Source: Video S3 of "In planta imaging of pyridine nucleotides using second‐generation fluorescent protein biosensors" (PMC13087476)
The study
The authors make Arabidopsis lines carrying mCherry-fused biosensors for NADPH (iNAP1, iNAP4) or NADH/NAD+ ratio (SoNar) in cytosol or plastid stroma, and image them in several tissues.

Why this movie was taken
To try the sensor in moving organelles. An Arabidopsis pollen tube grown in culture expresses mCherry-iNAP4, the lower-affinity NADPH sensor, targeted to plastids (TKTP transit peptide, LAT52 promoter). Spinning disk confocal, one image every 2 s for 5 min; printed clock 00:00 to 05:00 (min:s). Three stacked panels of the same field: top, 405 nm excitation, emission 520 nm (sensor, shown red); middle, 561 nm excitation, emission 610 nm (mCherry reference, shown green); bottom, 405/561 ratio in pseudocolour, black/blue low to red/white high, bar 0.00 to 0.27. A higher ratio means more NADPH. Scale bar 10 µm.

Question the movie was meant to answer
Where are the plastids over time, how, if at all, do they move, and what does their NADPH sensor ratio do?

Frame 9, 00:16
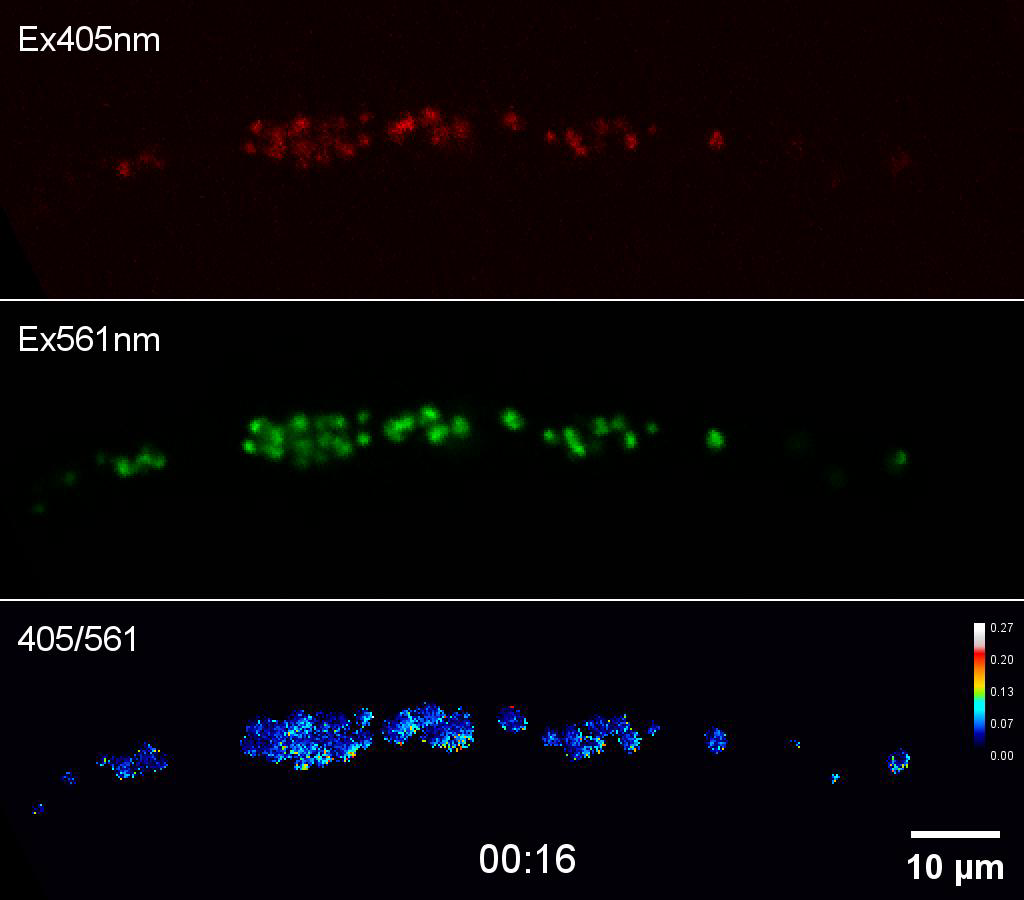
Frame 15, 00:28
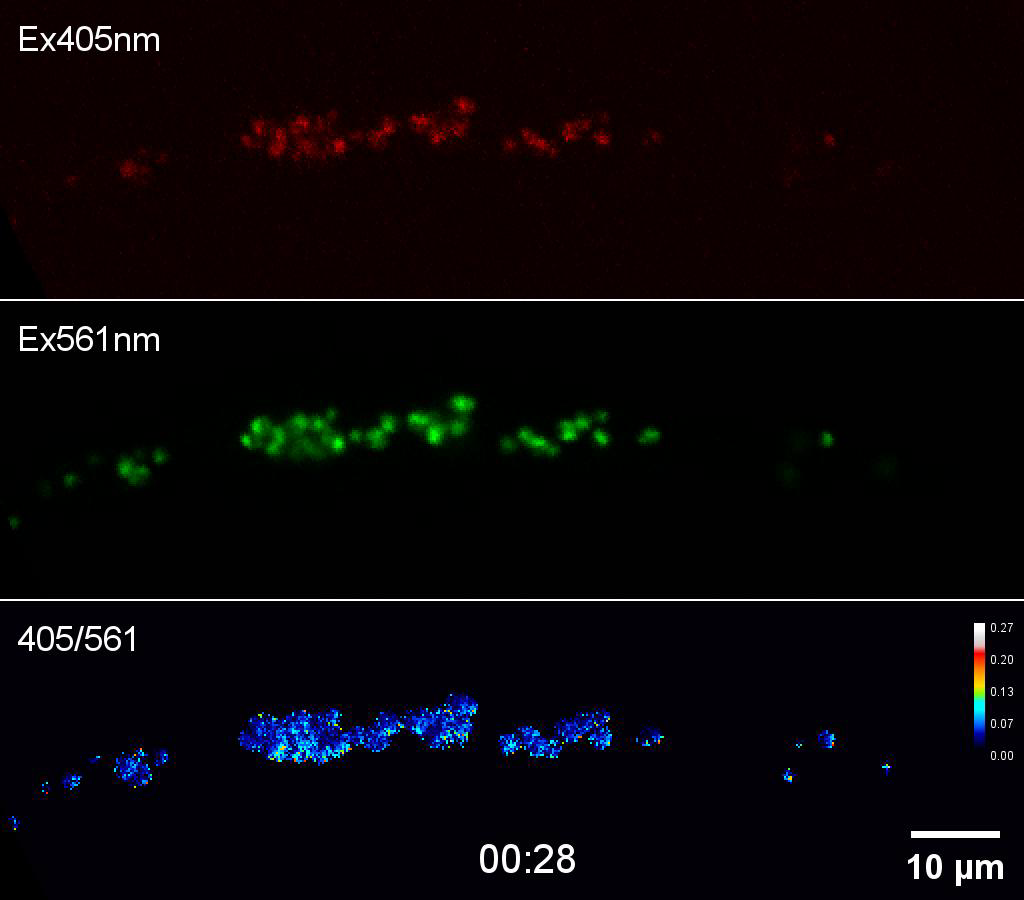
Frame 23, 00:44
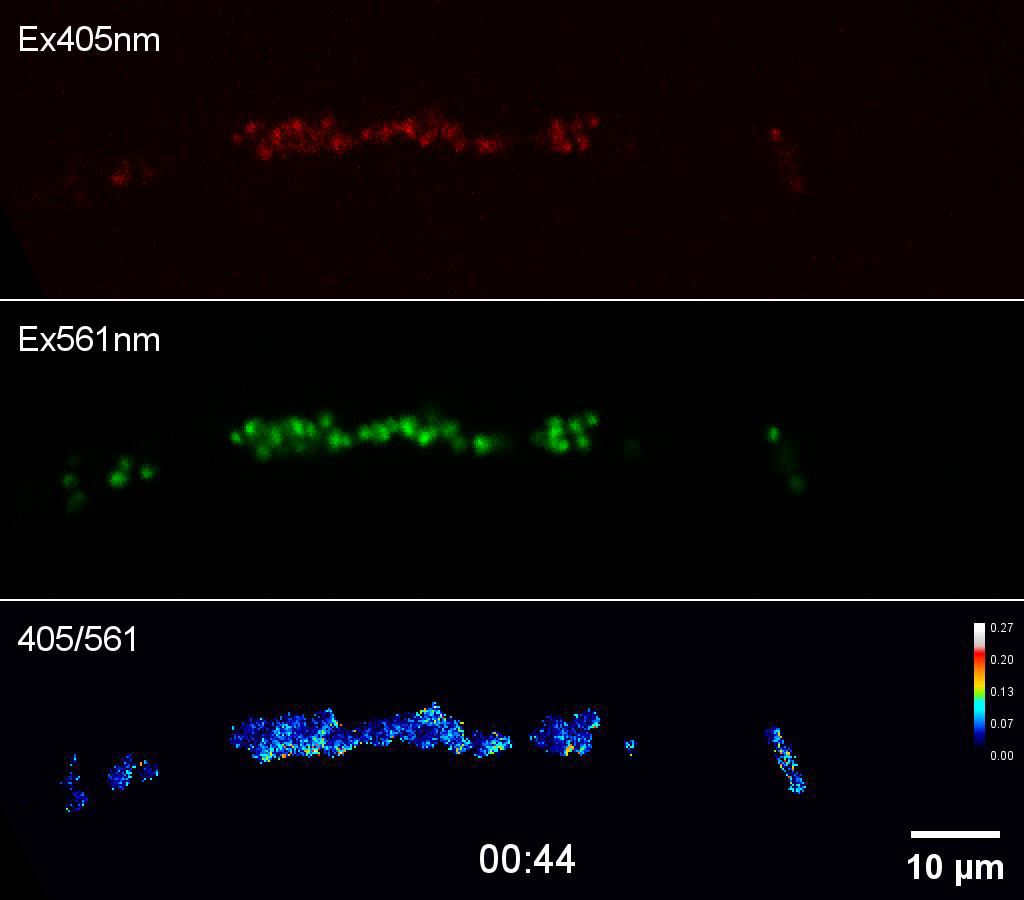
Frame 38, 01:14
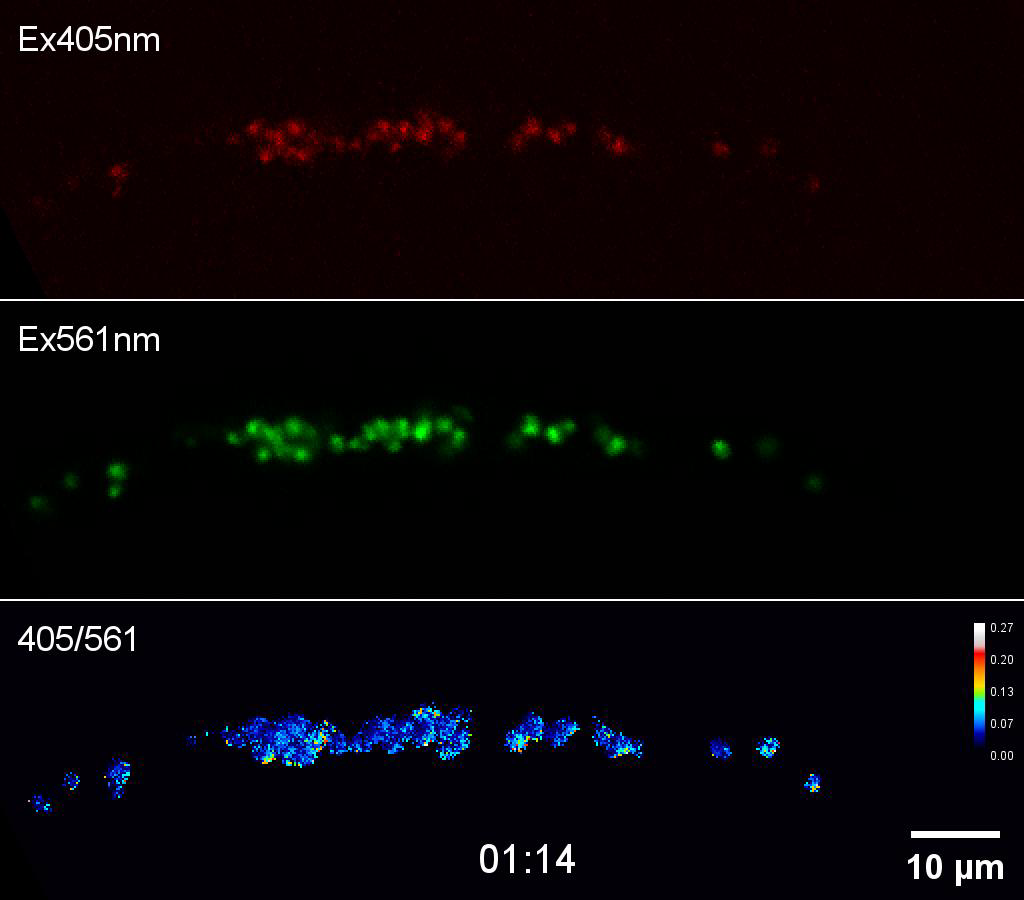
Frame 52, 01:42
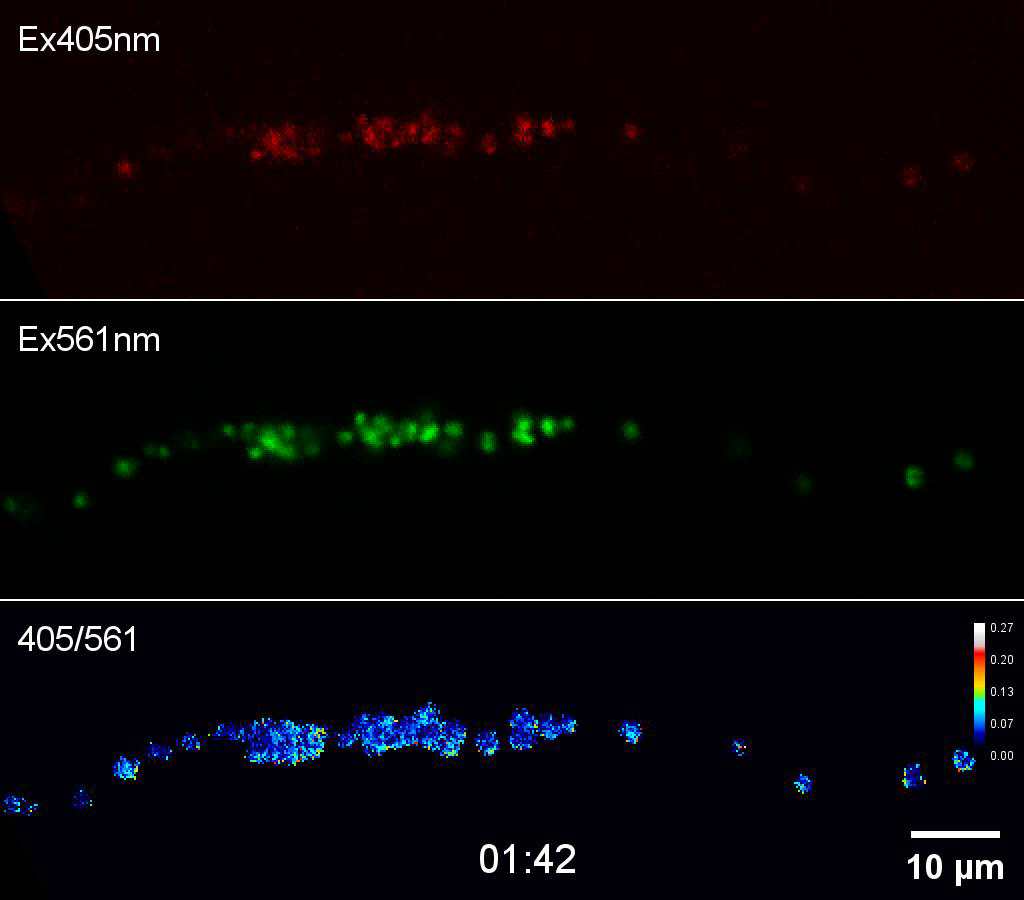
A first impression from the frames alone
Each flank appears to change its preferred direction as a block, alternating over minutes rather than mixing at random. Seen: the solitary plastid that joins the crowd's outer flank at 00:10-00:28 runs inward. At 01:46-02:24 outward plastids use that flank, while an inward runner at 01:06-01:22 and a plastid slipping back at 02:20-02:24 use the inner flank. At 03:04-03:26 the outer flank carries inward runners past outward ones on the inner flank, and the late solitary runner at 04:24-04:50 is again inward on the outer flank. So the outer flank looks inward, then outward, then inward, with at least one switch between about 02:34 and 03:04. The net traffic phases (inward, outward, inward) run roughly in step. Inference: helical or twisting actin cables that rotate about the tube axis would swap flanks in projection; bundles could also regroup, or each flank could hold both polarities and motors be recruited in turn. Few plastids define each phase and early inward traffic used both flanks, so the alternation may be chance.

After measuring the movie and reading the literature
Pollen tube plastids share two-way lanes
In one pollen tube, plastids were seen running both ways along the same side at the same time, once meeting head-on, so the sides do not act as one-way lanes that flip together; a weaker, leaky preference that changes over minutes could not be ruled out.

What could not be tested comes first: actin and depth were not imaged, so the cause of any lane pattern stays inference. The tests that came out against exclusive blocks, and those that lean towards them, are both given here.

The first reader proposed that each flank of the tube's bend works as a one-way lane which flips direction as a block over minutes. In textbook pollen tubes, actin tracks near the cortex lead tipward and central ones back (review), so lanes in projection are a fair idea.

The runs the reader lists are real. In a kymograph coloured by lateral position, outer-flank plastids run inward early, outward at about 01:48-02:54, inward again afterwards, and the late solitary plastid returns on the outer flank.

The exclusive block fails, in one tube and by two events checked peak by peak. At frames 37-41 an inward and an outward plastid are at the same place and height on the inner flank one frame apart and separate in opposite directions. At frames 89-93 two plastids on the outer flank approach head-on. Two others appear to turn back. Of neighbouring same-flank runs that overlap along the tube within 20 s, 13 of 24 were opposed with one midline and 13 of 29 with another, against 12.0 and 14.5 by chance. That is the reader's own condition for refutation.

Is there a leaky version? Direction switched 14 times in time order, against 16.7 with directions shuffled (p=0.22) and 15.8 with flanks shuffled (p=0.30). Separate timings for each flank fit 29 of 35 units, a common timing 26; shuffling flank labels gives 27.8 on average (p=0.27; 0.89 with the second midline). Against my reading: the outer flank alone fits 14 of 16 (p=0.07), separate timing against shuffled directions gives p=0.055, and pairs not restricted along the tube are opposed slightly less often than chance (43% against 51%). The tests find a perfect block, and a 10% leaky one in 80% of simulations, but a 20% leaky one in only 33%. So exclusive blocks are excluded; a leaky preference is not.

Neither of two sibling movies showed antiphase flanks, by a crude measure.

The likeliest account is ordinary: tracks of both directions overlapping in each projected flank, turnarounds, and slow drifts in net traffic. The source paper already reports forward and backward travel; Figure 5D plots only ratio along tracks, and its tracking protocol and tutorial, as sampled, do not treat flanks. Turnaround on actin bundles is known for root hair mitochondria. I score this low.

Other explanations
1. Rotating helical one-way cables. FOR: some runs seem to change side along their length, for example one outward run from +26 to -12, though the trace crosses other plastids near frame 96. AGAINST: opposite directions share a flank at one time. The needed test (actin z-stacks) cannot be run. About 4%.
2. Lanes separated by depth. FOR: reviewed actin polarity is tipward at the cortex and baseward in the centre; plastids differ in brightness and blur. AGAINST: the pair converging at frames 92-93 is in focus together, roughly. Needs z; cannot be run. About 14%, and compatible with the main account.
3. Leaky flank preference that alternates. FOR: 14/16 outer, 29/35 overall, p=0.055 against shuffled directions. AGAINST: no gain over shuffled flanks, no antiphase in 2 of 2 siblings. About 10%.
4. Bulk drift of the tube. AGAINST: stationary plastids at x about 800 and 890 stay while neighbours run both ways. Under 2%.

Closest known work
PMC13087476 (source, opened by passages): same movie, reports forward and backward plastid travel; no flank analysis. Nearest mechanism: PMC3953408 (opened by passages), root hair mitochondria turn around and move both ways along circular F-actin bundles, extended by its authors to pollen tubes; different organelle, cell and site. PMC6321563 (opened by passages): review, shank actin tipward near the cortex and baseward in the centre. PMC7921805 (opened by passages): Arabidopsis sperm cells go forward and back with pauses, modelled as a tug-of-war; different cargo. PMC10346980 (opened by passages): lipid droplets in Arabidopsis pollen tubes need actomyosin. PMC9763403 (opened, word search gave no match). Left as new: only a small description, that opposite-going pollen plastids share one projected flank; no new mechanism.

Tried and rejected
Automatic linking lost the fastest plastids, so runs were traced by hand from the kymograph and refined to the local peak; peaks can jump where runs cross, so the two key events were rechecked by listing every peak and by eye. Two midlines and three flank thresholds gave no significant switch count. The tube wall is not visible, so flanks are defined from plastid positions. The flow-energy index swings late where flanks are nearly empty, and was not used there. Not run: shuffles that keep each plastid's runs together (identities cannot be followed through merges, for example at frame 94), z-stacks, actin. Root hair movies not opened: another cell type.

